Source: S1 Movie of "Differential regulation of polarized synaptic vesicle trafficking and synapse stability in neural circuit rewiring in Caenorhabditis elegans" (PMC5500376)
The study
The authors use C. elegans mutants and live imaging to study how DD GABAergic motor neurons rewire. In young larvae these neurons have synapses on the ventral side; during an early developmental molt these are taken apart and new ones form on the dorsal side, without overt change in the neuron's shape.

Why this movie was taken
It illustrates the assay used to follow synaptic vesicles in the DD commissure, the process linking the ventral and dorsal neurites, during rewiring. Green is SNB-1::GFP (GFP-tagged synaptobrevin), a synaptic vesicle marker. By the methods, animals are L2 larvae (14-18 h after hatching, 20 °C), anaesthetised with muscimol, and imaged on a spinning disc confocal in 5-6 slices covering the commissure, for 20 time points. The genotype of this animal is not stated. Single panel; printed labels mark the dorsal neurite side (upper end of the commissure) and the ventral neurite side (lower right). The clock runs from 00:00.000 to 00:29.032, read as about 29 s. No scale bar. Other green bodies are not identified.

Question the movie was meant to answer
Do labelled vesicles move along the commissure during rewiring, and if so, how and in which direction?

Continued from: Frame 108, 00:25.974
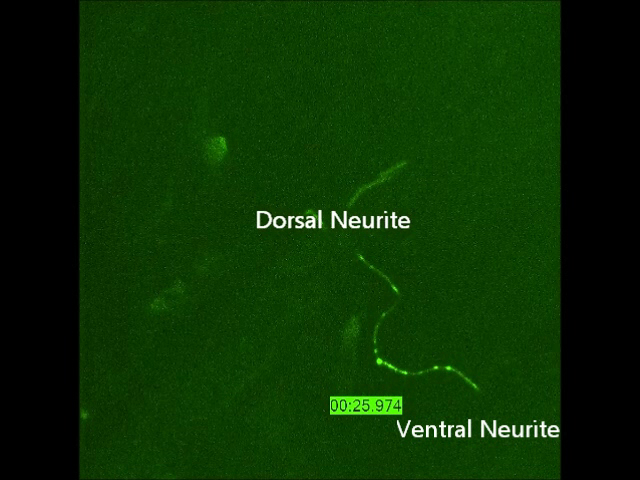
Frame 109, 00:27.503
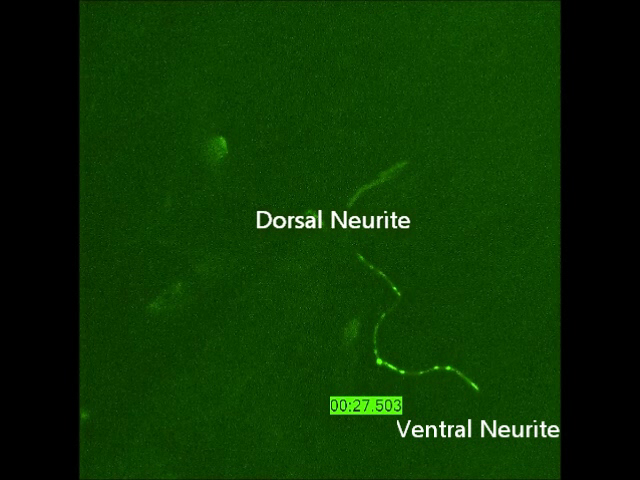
The small vesicle group between the bend and the ventral pair has probably stepped dorsally again after its brief pause. Its SNB-1::GFP spot moved toward the bend by about a quarter of the ventral pair's spacing, while that pair and the bend cluster held their places, so the process did not slide. Another short shift the same way after a pause supports intermittent, dorsal-biased motor stepping of this one group, though vesicles redistributing within it could also move its bright centre.

Behind it, faint signal nearer the ventral pair has tightened into a distinct spot at nearly the same site, so local bunching or sharper focus fits better than a new arrival. Signal also gathers at the ventral end of the visible process, where carriers could be entering or leaving. At the dorsal curve, the drawn-out punctum resolves into two spots, perhaps vesicles separating, but unrelated bodies change texture too, so focus could explain both. The large clusters stay parked at 27.5 s, and net transport remains unproven.

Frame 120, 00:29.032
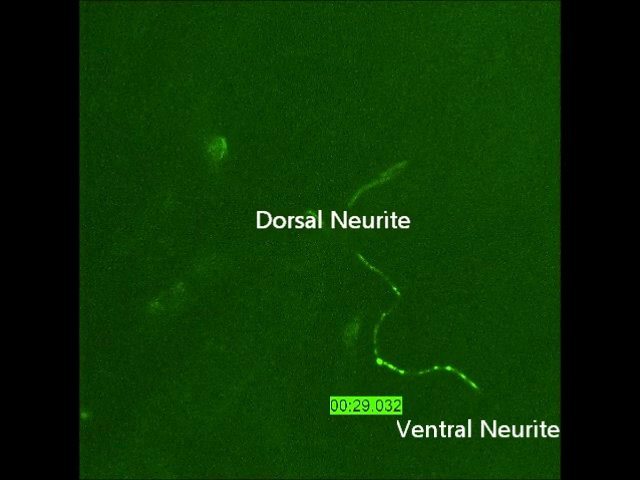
The ventral end of the commissure gives a new hint of dorsal-ward traffic. A distinct SNB-1::GFP spot now lies between the visible ventral end and the stationary ventral pair, where signal had been weak. The signal gathered at that end one time point ago has fallen as this spot appeared, so a small vesicle group probably ran dorsally from it, covering slightly more than the ventral pair's spacing. The pair's bend-side member also dims, by less than the new spot gains, so a group leaving it ventrally would not account for the whole spot; the 1.5 s gap hides the path.

The small group that probably stepped toward the bend now pauses, while the spot behind it weakens and spreads. In the dorsal half, the two curve spots persist but fine signal near the dorsal end fades, perhaps through focus.

Over 29 s, the large clusters have stayed parked, as tethered vesicles or inactive or balanced motors would allow. Smaller groups between the pair and the bend showed short, intermittent steps, mostly dorsal. From the spot first seen beside the pair at 10.7 s to the one now nearest the bend, the bright signal has shifted by about twice the pair's spacing. No sustained run is seen, so net transport toward the new synapses remains unproven in this animal.

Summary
The commissure carries synaptic vesicles between a DD neuron's ventral and dorsal neurites. From other work, kinesin-3 and dynein drive such cargo in opposite directions along microtubules. SNB-1::GFP shows two vesicle populations here. Large clusters, at the sharp bend and in a pair nearer the ventral neurite, hold their positions from 0 to 29.0 s, probably tethered or with inactive or balanced motors. Parked does not mean unchanged: the pair's bend-side member stretches toward the bend at 9.2 s, then at 10.7 s is compact and weaker as a bright small group appears beside it.

From there, small groups step toward the bend with pauses between. The clearest steps are at 15.3, 16.8, 24.4 and 27.5 s, with a pause of several seconds from 18.3 s. At 24.4 s two groups probably merge, since the single spot carries their combined signal. At 29.0 s another spot appears ventral of the pair as signal at the ventral end falls. In the dorsal half, one punctum probably steps a short way ventrally to the dorsal curve at 7.6 s; later, puncta there mostly keep their sites and vary in sharpness, and the curve punctum resolves into two from 27.5 s.

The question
Largely answered for short distances. Some labelled vesicle groups move, by short steps and pauses, while most bright material stays put. The best evidence is the stretch between the bend and the ventral pair. The bright signal there shifts dorsally by about 1.5 times the pair's spacing between 15.3 and 29.0 s, and about twice that spacing from 10.7 s, while the clusters on either side keep their places.

Merging, splitting and 1.5 s gaps mean this is not one group throughout. The likely ventral step in the dorsal half shows that movement need not all go one way. No vesicle is followed to the dorsal neurite, so net dorsal transport is not shown, and fast runs could be missed.

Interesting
The bend-side member of the ventral pair loses signal relative to its partner from 10.7 s, just when the small group appears beside it, and is weaker still at 22.9 and 29.0 s. It probably feeds vesicles to the mobile groups. I am fairly sure of the loss and moderately sure of the link, since the new spot gains more signal than the cluster loses and focus could contribute. Photoconverting SNB-1 in that cluster would show where its vesicles go.

Some sites hold cargo for long periods: the sharp bend, the dorsal curve, and a spot between the pair and the bend where groups pause and faint signal remains after they leave. In other C. elegans motor neurons, most pauses of vesicle precursors occur at microtubule ends [PMC7873188], so these may be such ends, or places set by curvature. I am sure the sites persist, but the cause is a guess from one axon. Mapping puncta and microtubule ends across many animals would test it.

The dorsal shift is stop-and-go rather than a sustained run. Motors may engage briefly, tethers may recapture vesicles, or cargo may wait to change microtubules. I am fairly sure of the pattern. Faster single-plane imaging with kymographs, in wild type and in kinesin-3, dynein and tethering mutants, could separate these.

